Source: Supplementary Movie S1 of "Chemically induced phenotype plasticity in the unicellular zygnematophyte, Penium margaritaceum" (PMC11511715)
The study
The authors treat Penium, a zygnematophyte (the algal group that is sister to land plants), with drugs that act on internal cell components, and examine cell shape, growth, division and the cell wall. An untreated cell is a cylinder made of two semi-cells, each with a multi-lobed chloroplast, on either side of a central zone, the isthmus, which holds the nucleus. New wall is normally added at the isthmus, and the cell later divides there.

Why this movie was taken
It follows live cells in 8 µg/mL cytochalasin E, a drug that disrupts actin. Many cells, embedded in 4% agarose, are seen in one field by transmitted light with a 10x objective and constant illumination. No fluorescent marker is described for this movie; colours are those of the transmitted-light image. One image every 30 min, 91 frames; the printed clock runs from 24:00:00 to 69:00:00, read as hours (its zero is not stated, probably the start of treatment). Scale bar 150 µm.

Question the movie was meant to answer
What happens to the shape, growth and division of Penium cells over time in cytochalasin E?

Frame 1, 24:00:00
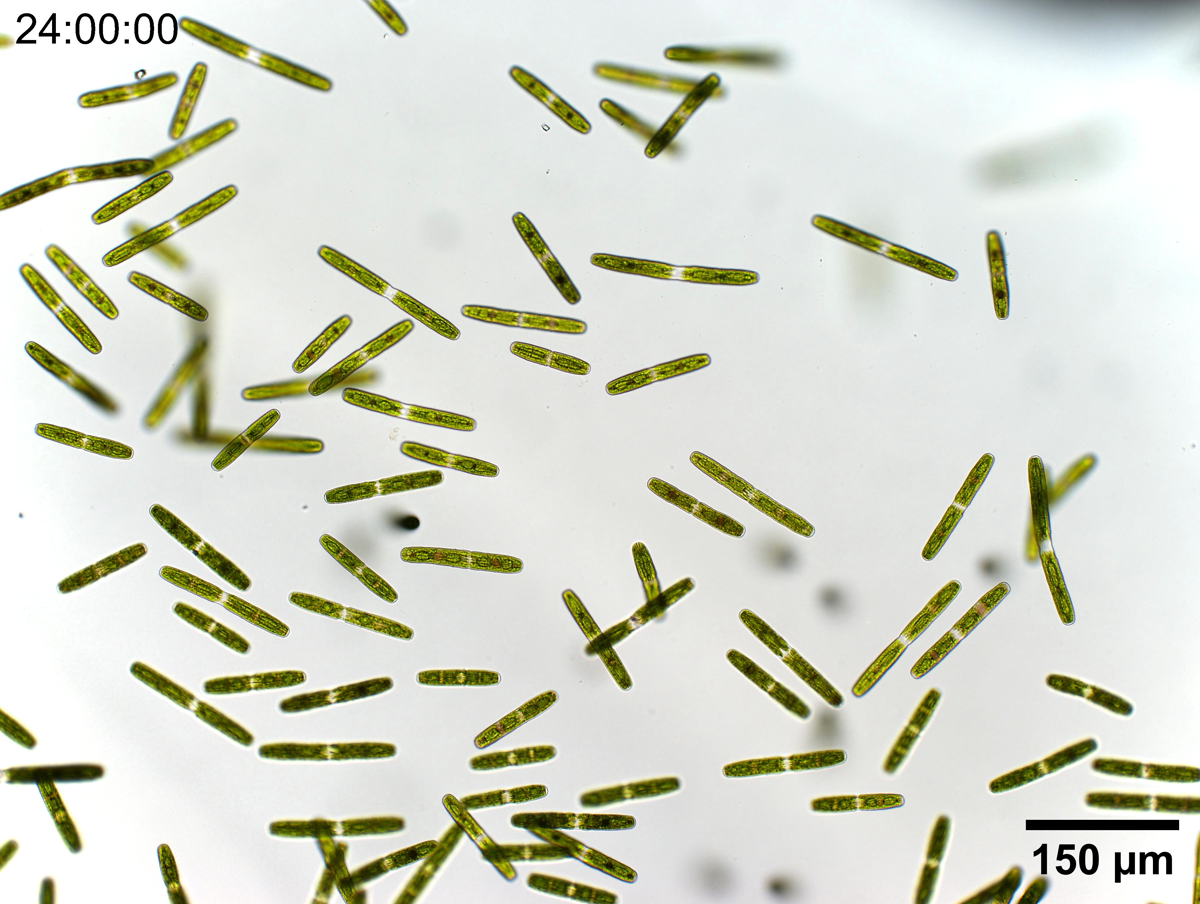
Each Penium cell is a walled cylinder under turgor. Two semi-cells, packed with green chloroplast lobes, flank a pale, chloroplast-poor isthmus that houses the nucleus. From other work, the wall is an inner cellulose layer beneath a calcium-bound pectin lattice. Secretory vesicles deliver fresh pectin at the isthmus, so the cell lengthens from its middle while its older ends stay fixed, and cellulose helps keep that growth narrow. Actin filaments drive cytoplasmic streaming and probably carry or help target these vesicles. Cytochalasin E blocks filament assembly, so the experiment asks whether cells without normal actin can still place wall correctly, elongate as cylinders and divide.

At 24 h the population still looks largely normal in form. Cells are straight or slightly bent rods of fairly even width with rounded ends, and I see no clear swelling at any isthmus. Lengths range from roughly 75 to 160 µm, as expected of an unsynchronised population in which short cells are probably recent daughters. Several of the longest cells have a wide, clear gap between their chloroplasts, suggesting expansion or preparation for division, though one frame cannot show whether they are growing. If the clock starts at drug addition, a day of exposure has not yet visibly distorted these cells.

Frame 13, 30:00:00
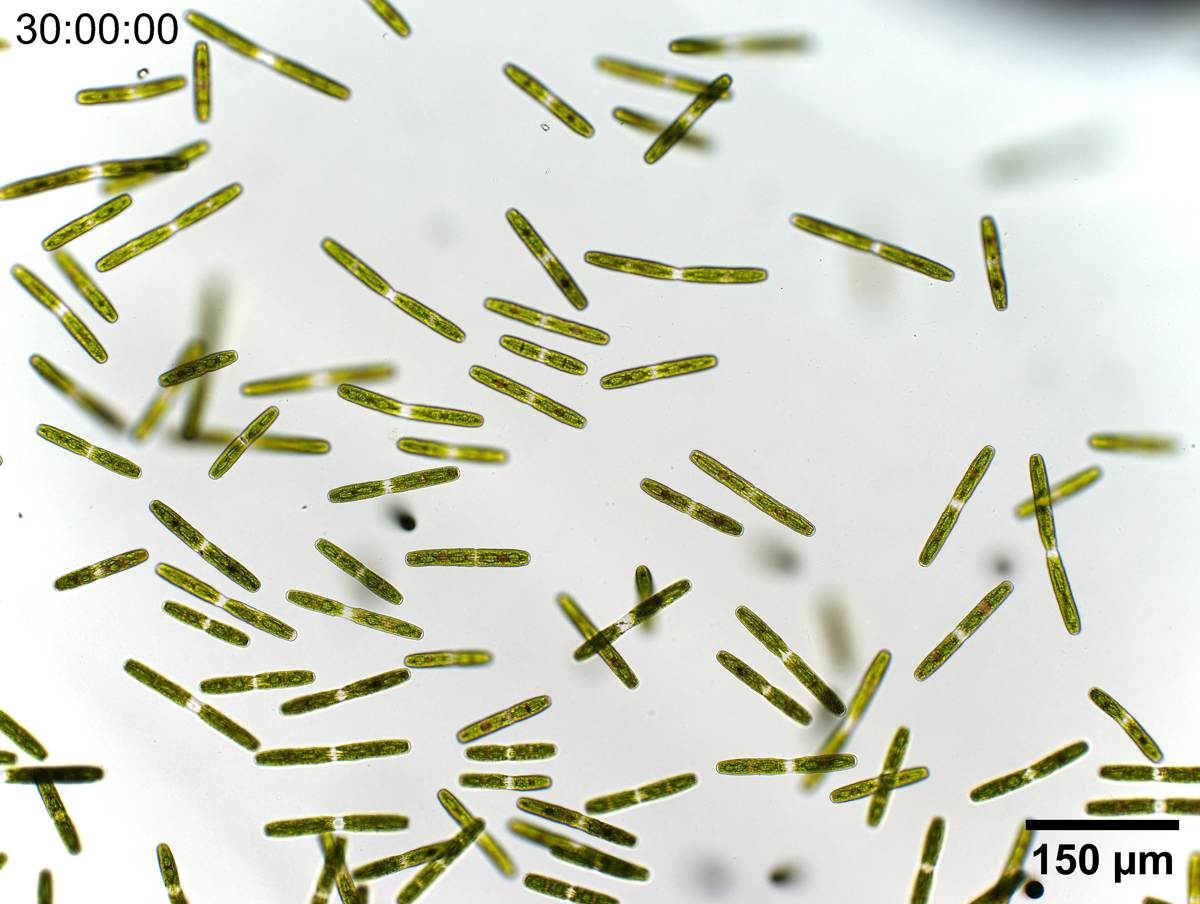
The cells are still growing as cylinders. Several of the longer ones add roughly 10% to their length in six hours, from about 160 to 180 µm in the clearest case, while their width stays much the same. In many growing cells the chloroplast-poor isthmus remains pale or widens, which fits new wall being inserted there and the semi-cells being pushed apart, though unlabelled images cannot show the deposition itself. Turgor still drives extension, and the wall still resists widening, so any loss of actin has not yet visibly spoiled growth control; a slow or partial drug effect is possible.

One long cell is already changing state. Its clear isthmus stops widening at about 27-28 h and starts to narrow, and by 29-30 h a small pale gap has opened midway along each half. This could be the chloroplast making room for two daughter nuclei, but the gaps are faint and nuclei are not resolved. I see no isthmus bulge and no separation.

Some cells also slide and pivot past stationary neighbours, including a short cell that travels more than its own length. In other work, Penium glides by secreting mucilage, and actin drugs did not block that secretion [PMC7289721], so it probably continues here, although passive drift through loosely set agarose could contribute.

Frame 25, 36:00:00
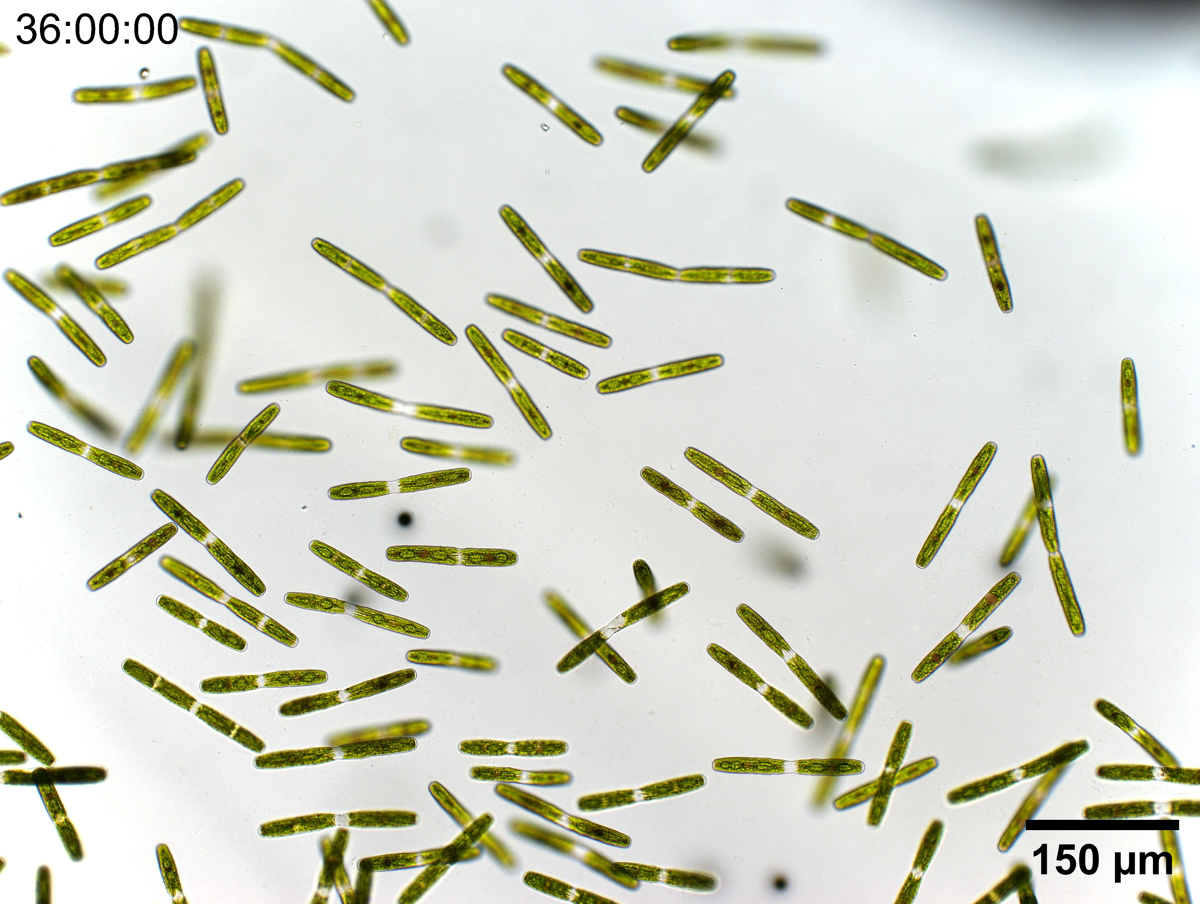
Several of the longest cells now stop opening their isthmus and set up a new pale band midway along each half, their first clear step toward division. In one, both bands appear between 32 and 33 h, and the broad clear isthmus then narrows as chloroplast closes in. A second has both bands by 32 h, and a third gains one by 31:30. In untreated Penium, daughter nuclei move rapidly after mitosis from the isthmus to the centre of each future daughter [PMC4844280]. The bands are therefore probably daughter isthmuses, where the chloroplast has parted for a nucleus, though nuclei are not resolved. If so, this step does not need normal actin, or the block is incomplete.

Many in-focus cells add another 5-15% to their length without swelling, so the wall still resists turgor sideways and yields mainly along the axis. One long cell stays straight until about 32:30, after its bands have formed, then bends at its old isthmus, by roughly 13° at 33:30 and about 25° by 35-36 h. Soft new wall or a partly built junction could act as the hinge. Several others have narrow waists, but I cannot resolve septa and see no clean separation.

Short cells still pivot and travel, one crossing into focus from another depth. This fits continued mucilage-driven gliding, but drift through weak gel remains possible.

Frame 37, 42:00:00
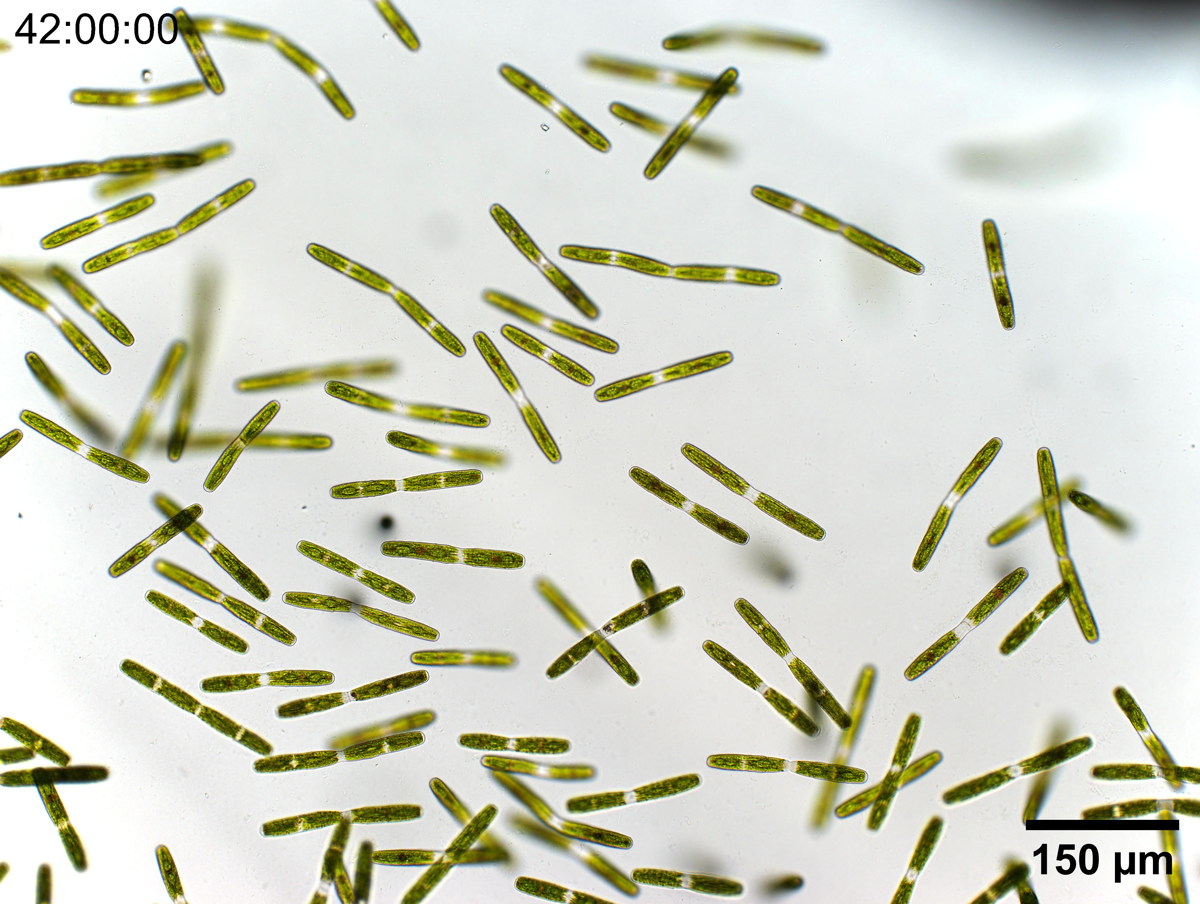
Growth is moving from the old isthmus to the new bands in each half. In one waisted cell that lengthens from about 190 to 215 µm, the old isthmus stays filled, while both bands brighten and the chloroplast lobes on either side of each band move apart. This supports reading the bands as daughter isthmuses where wall is now inserted. A second long cell brightens its two bands in the same way. The halves stay joined in both, as in other waisted cells, so the junction is not being completed or not being released.

Several cells also no longer extend straight: they bend at the middle. One cell with a broad clear isthmus is straight at 36 h and gradually kinks there, and a long neighbour and a few others bend similarly, without obvious swelling. New isthmus wall is probably softer than the older semi-cell wall, so slightly uneven extension, or agarose resisting the pushing ends, would turn the axis. Disturbed actin could make secretion uneven, but there is no untreated control here.

Many in-focus cells gain about 5-12% in length, and short cells still move.

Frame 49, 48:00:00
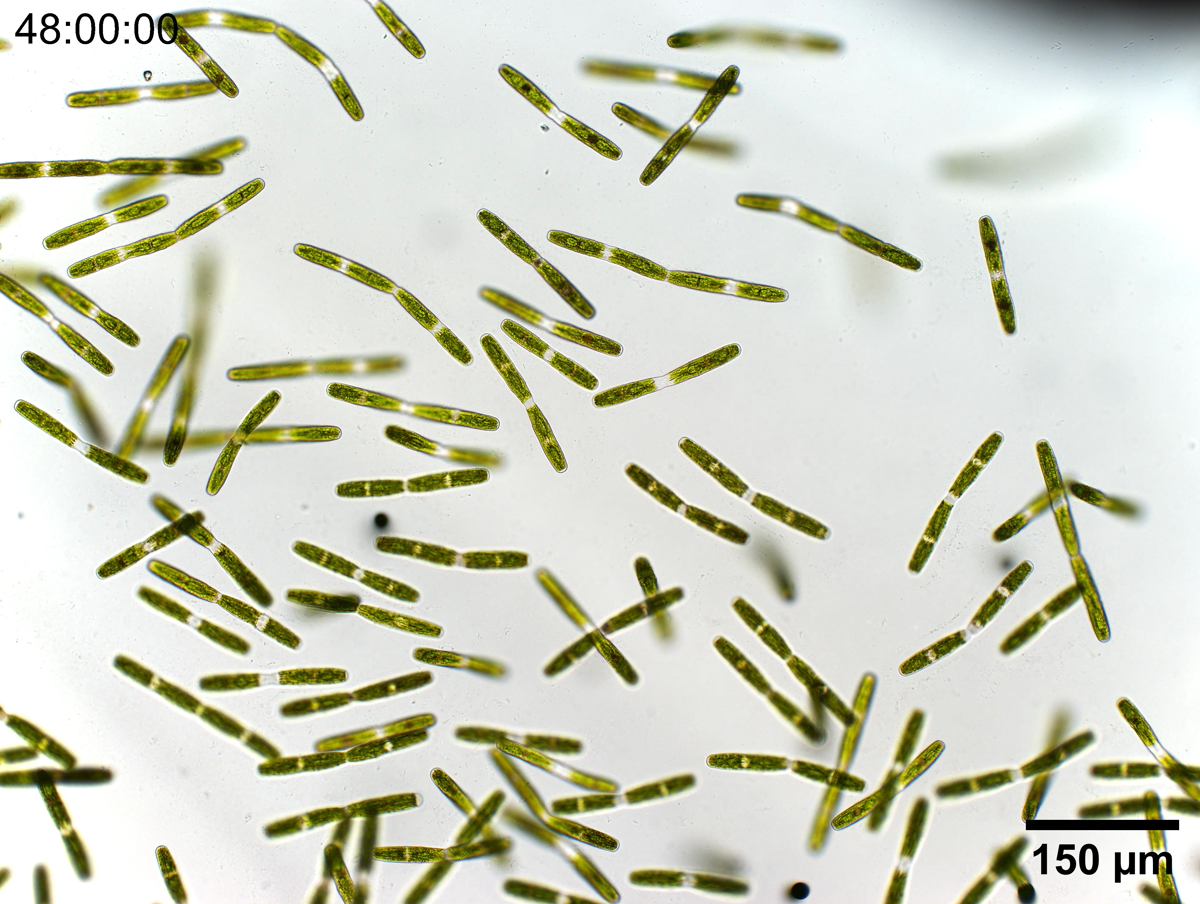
More cells switch from one growth zone to two, and in one a probable cross-wall shows. In two cells with broad clear isthmuses, dark spots midway along each half are replaced by pale bands, by 45:30 in one and 46 h in the other, each within about an hour. The old isthmus then partly refills or narrows to a waist. A focus step at 45 h makes older bands elsewhere look suddenly brighter, so I count only these two as new. The speed fits daughter nuclei arriving, as in the earlier cells, but nuclei are not resolved.

In the first of these cells a thin line spans the clear isthmus at 45:30-46 h, and the cell bends there. This is probably a septum or the edge of one, so cytokinesis at least starts in this cell.

One waisted pair lengthens from about 220 to 240 µm, with its bands persisting, so both daughters keep growing while joined. Another pair kinks sharply at one such band, suggesting that soft new wall bends there too. I see no clean separation or isthmus swelling. Either the junctions are incomplete or finished daughters are not released; the drug, the gel and normal timing all remain possible causes.

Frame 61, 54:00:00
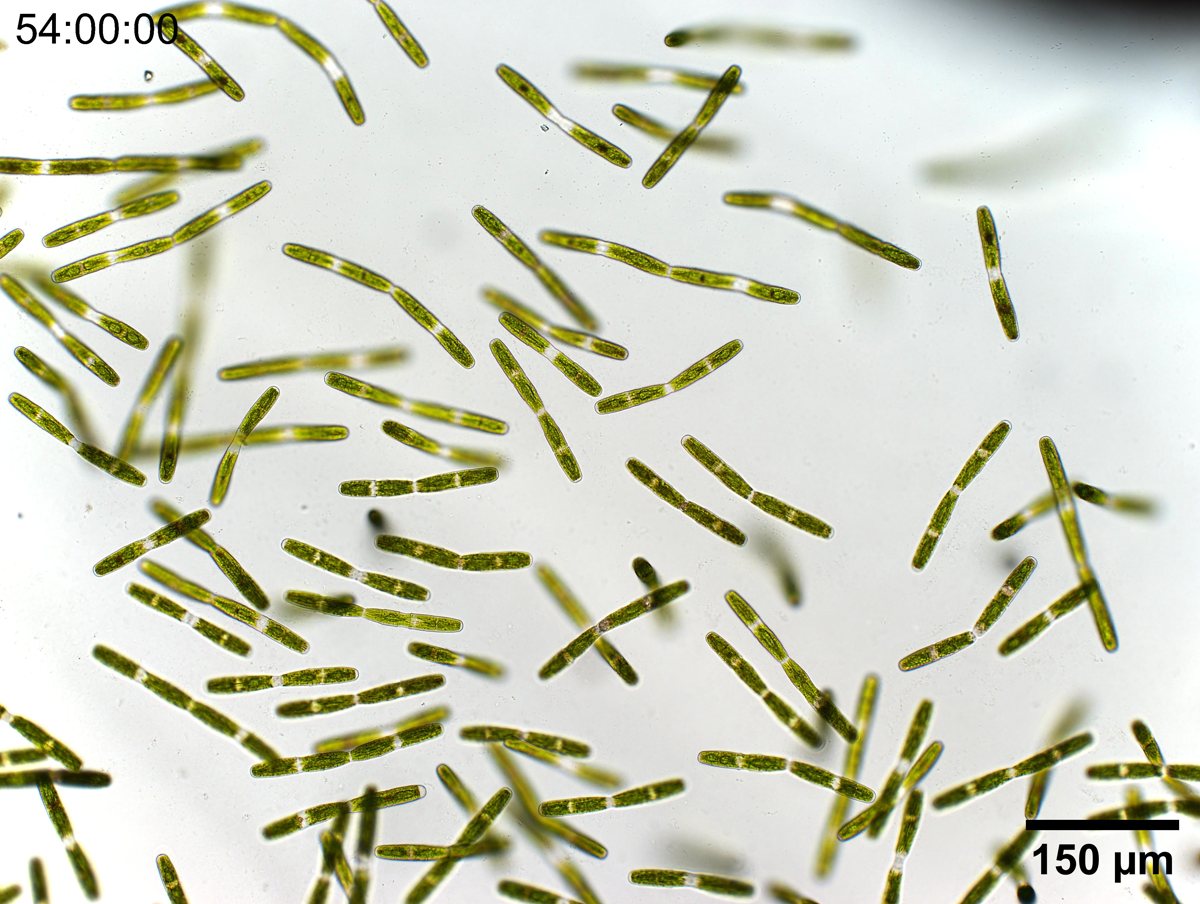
The daughters keep growing while still joined end to end, so attached pairs are becoming longer chains. The longest in-focus pair goes from about 240 to 260 µm as its two bands widen, from about 12 and 17 µm to 17 and 27 µm, while its waist stays narrow. This supports my reading of the bands as new daughter isthmuses where wall is being added. A single Penium cell normally reaches about 225-240 µm [PMC7289721; PMC4844280], so this pair is now longer than one ordinary cell.

More cells follow the same sequence: one long cell with a broad clear isthmus refills it with chloroplast and now shows three narrow bands. In the sharply kinked cell, where a cross line showed earlier, the clear gap shrinks and by 51-54 h two rounded ends face each other across the waist, still touching. Its daughters have probably been partitioned and begun to shape new poles. A shorter cell is at the earlier stage, opening a clear isthmus and bending there as it grows from about 115 to 130 µm.

Chloroplast remodelling and axial growth therefore persist in the drug. I still see no clean separation or swelling. In most pairs I cannot tell an incomplete cross-wall from a complete one that does not split.

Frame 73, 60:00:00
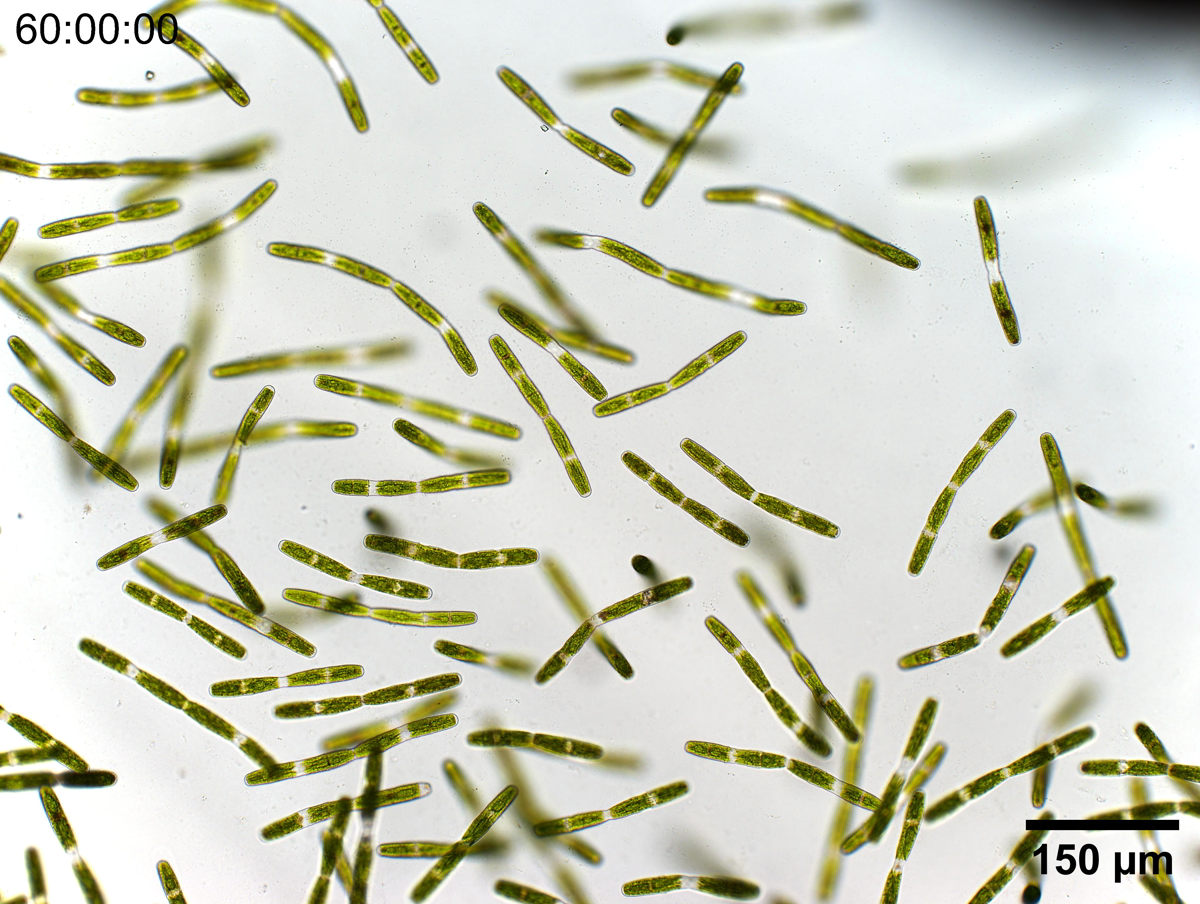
The attached daughters keep inserting wall at their own isthmuses, so the joined pairs lengthen as chains. One waisted pair grows from about 160 to 180 µm as pale bands in its halves persist or widen. Another goes from about 155 to 175 µm, and the longest in-focus pair reaches roughly 275 µm. Widths stay nearly constant and I see no isthmus swelling, so turgor still produces mainly axial extension.

A late cell now makes the switch that others made a day earlier. The dark spot in each half of a long, clear-waisted cell starts to pale at 54:30 and is a pale gap by 56-57 h, while chloroplast moves into the broad isthmus and narrows it. The programme that sets up two daughter isthmuses therefore still runs late in the movie.

Bending also progresses. One cell bends gradually at its pale middle as that zone opens, and a previously kinked pair folds slightly further at its waist. The slow change suggests a growing or compliant junction yielding, perhaps as the gel resists the lengthening arms, rather than a sudden break. Uneven secretion remains possible.

No pair visibly separates, even those waisted for many hours. That fits blocked completion of division as well as slow release.

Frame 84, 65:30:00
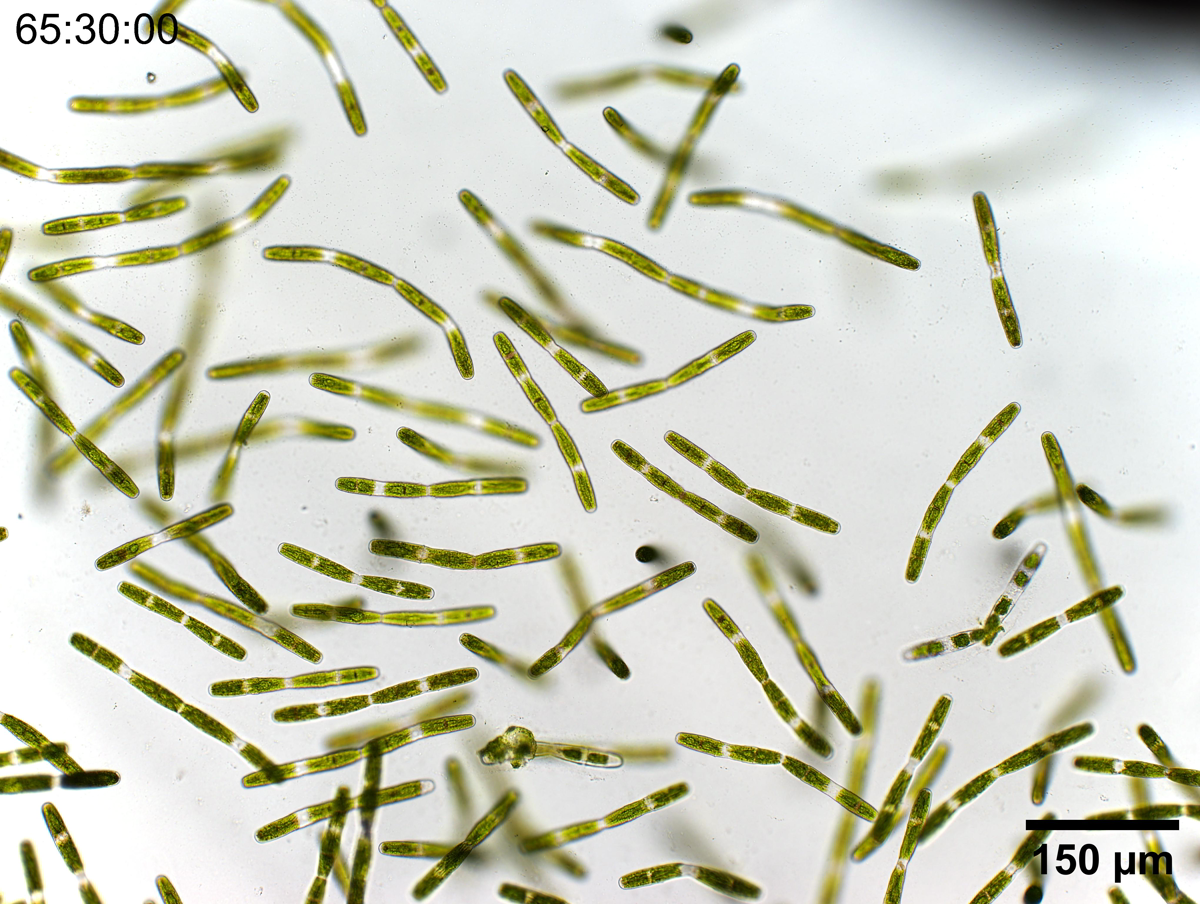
Two joined pairs burst within two hours, while most of the population keeps growing. The kinked pair is intact at 61 h. By 61:30 chloroplast has spilled out of the wall at its bent waist, and by 62 h the rest has shrunk into separate clumps inside clear, still cylindrical walls. The wall therefore failed at the junction, and turgor pushed the contents out through it. A second, straighter pair is intact at 62:30 and has burst by 63 h: a lobed mass of contents covers one half, and the other half is a largely emptied wall holding two chloroplast remnants. Neither recovers.

In each case both halves die within one half-hour frame interval. Either the two halves shared cytoplasm through an incomplete cross-wall, or one break at the shared junction opened both. Bending stress, poorly built junction wall or general drug toxicity could each have caused the failure, and two pairs cannot tell us which.

Elsewhere, joined pairs still insert wall: the longest in-focus pair goes from about 275 to 290 µm and another from about 170 to 185 µm, at nearly constant width. I see no clean separation, so growth continues without release.

